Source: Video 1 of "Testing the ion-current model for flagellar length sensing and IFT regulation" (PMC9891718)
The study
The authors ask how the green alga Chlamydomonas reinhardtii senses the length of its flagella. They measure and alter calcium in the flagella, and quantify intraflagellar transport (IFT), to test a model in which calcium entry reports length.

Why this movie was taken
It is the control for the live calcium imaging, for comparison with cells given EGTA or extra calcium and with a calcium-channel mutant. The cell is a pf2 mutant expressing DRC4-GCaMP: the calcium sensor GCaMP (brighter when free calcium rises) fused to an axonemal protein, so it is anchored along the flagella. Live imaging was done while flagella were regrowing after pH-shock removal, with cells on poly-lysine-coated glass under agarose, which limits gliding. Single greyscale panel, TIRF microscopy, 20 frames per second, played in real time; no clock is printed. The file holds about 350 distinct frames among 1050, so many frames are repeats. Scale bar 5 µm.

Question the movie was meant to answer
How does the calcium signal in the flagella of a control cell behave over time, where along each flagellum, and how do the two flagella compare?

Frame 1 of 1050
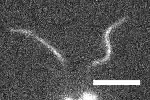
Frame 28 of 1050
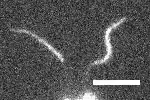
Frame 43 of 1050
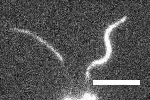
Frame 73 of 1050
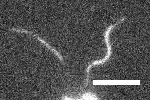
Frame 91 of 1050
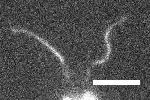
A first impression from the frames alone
Two flagella of similar visible length fire calcium surges at very different rates. Seen: the curved flagellum surges about 20 times. The straighter one has three full-length surges and a few small proximal rises. At rest the two look similarly dim (frames 499, 976), and the straighter one can surge strongly (frame 689), so it does not lack sensor or channels. Established: the ion-current model ties average calcium entry to length. Inference: over tens of seconds, something other than length sets excitability in each flagellum. Candidates are cis/trans identity or redox state, channel number, and membrane strain (the more active flagellum is also the more bent one). If this lasts over the minutes of growth, a length readout from total calcium would differ between two flagella of near-equal length.

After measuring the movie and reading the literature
Sister flagella of one alga flash unequally
In this one alga, a flagellum showed about five times more calcium flashes than its sister of nearly equal visible length, which is real but is already plotted and discussed in the source paper.

What this movie cannot test comes first: the cause of the difference, and whether it lasts through minutes of growth. There is one cell and one clip, no eyespot is visible, and the bases of the flagella are hidden.

What is seen is clear. A flagellum resting on glass shows sudden calcium rises along most of its length. In this cell one flagellum gave 21 and its sister 4 at a middle threshold, and the imbalance held at all four thresholds. The busy flagellum led in six of seven windows and tied in one; a second tracing agreed. Visible lengths differ by about 3%. The quiet flagellum can surge almost as strongly as its sister and late in the movie rests at the same brightness, although early on it was dimmer. Movement, noise and repeated frames do not explain the result.

Imbalance is not a rule. Of four other calcium movies, the channel mutant is lopsided, though its ratio falls from about four to two with a different tracing. The extra-calcium and dual-colour cells are balanced, and the EGTA cell has no events, which shows that the method is silent when entry is blocked.

The best description is that each flagellum bursts largely on its own and this pair was caught with one in a busy state. Three of four active cells show uncorrelated sisters. The fourth, with extra calcium, counts against this: its sisters are weakly synchronous even after background removal (0.19, p=0.009). Independence therefore may not hold at high calcium. Earlier dye work supports separate compartments.

Bend is tempting, since the busier sister is more bent in both lopsided cells, but the tests went against it: surges do not follow local curvature, and bend does not significantly predict count over eight flagella. A cis or trans identity remains open; a later study found a cis bias in a redox mutant but no such difference in untreated wild type.

The reader's inference that something besides length sets the rate is sound and is the authors' own. Figure 3A plots this movie with its quiet and busy flagella. A supplement shows six control pairs, one equally lopsided. The text says that sisters are uncorrelated and that frequency does not follow length in controls, and the discussion lists contact, gliding and phototaxis as possible reasons. The dual-colour figures add only single-flagellum records. The finding is real, ordinary and already in print.

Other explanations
1. Bend or surface strain raises rate. Tests against it: within a flagellum dF/F does not follow local curvature (Spearman -0.08, p=0.58; 0.15, p=0.28); over 8 active flagella bend vs count is 0.43, p=0.29; Video 9 flagella are active with bends of only 37 and 65 deg. For: the busier sister is more bent in 2 of 2 lopsided cells (257 vs 98; 258 vs 115 deg), and the CaCl2 pair is equal in both (180 vs 187); the paper suggests a mechanical trigger. About 15% as a contributor; adhesion unmeasured.
2. Fixed cis/trans or redox identity. Untestable: no eyespot. For: cyb5d1 mutant cis 0.32 Hz, trans <0.1 Hz. Against: the same paper reports no such difference in its untreated wild type (both). About 15%.
3. Length. Against: 3% visible difference; the paper finds frequency not correlated with length in controls. Open: hidden bases; frequency does correlate with length in CaCl2 cells (0.33). Under 5%.
4. Less sensor, focus or contact in the quiet flagellum. Against: similar late rest, near-equal largest event, no movement. For: dimmer early rest (29.0 vs 35.7). Under 5%.

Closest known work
Nearest: PMC9891718, the source paper (opened): same cell, same result, same argument against length; it lacks only a sister-pair count and bend measure. Left as new: nothing established, only those two small numbers.
PMC3555763 (opened): each flagellum generates calcium elevations independently; no rate asymmetry or length.
PMC5111745 (opened, passages): non-coincident repetitive elevations in the two flagella after hypo-osmotic shock; stimulus-driven, dye-based.
PMC13505981 (opened, passages): cis-biased spikes in a redox mutant, eyespot identity known.
PMC3679542 (opened, passages): calcium-dependent IFT pausing and gliding; no sister comparison in the passage read.
Collingridge 2013 and Fort 2021: not found in the searches; known here only through citing papers.

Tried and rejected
Global brightness artefact, movement, repeated frames and noise peaks as causes. Local curvature as the site of surges: no relation. Bend as a predictor over 8 flagella: not significant. Sister synchrony in CaCl2: 0.54 raw, 0.27 detrended, 0.19 after background regression, p=0.009; kept as evidence against general independence. Main and ppr2 stay uncorrelated after the same treatment (-0.12 and -0.06). A first draft said the right led in all seven windows; a check shows one tie. Searches for Collingridge 2013, Fort 2021 and Nievergelt 2022 did not return them; a mechanical-trigger search found nothing closer.

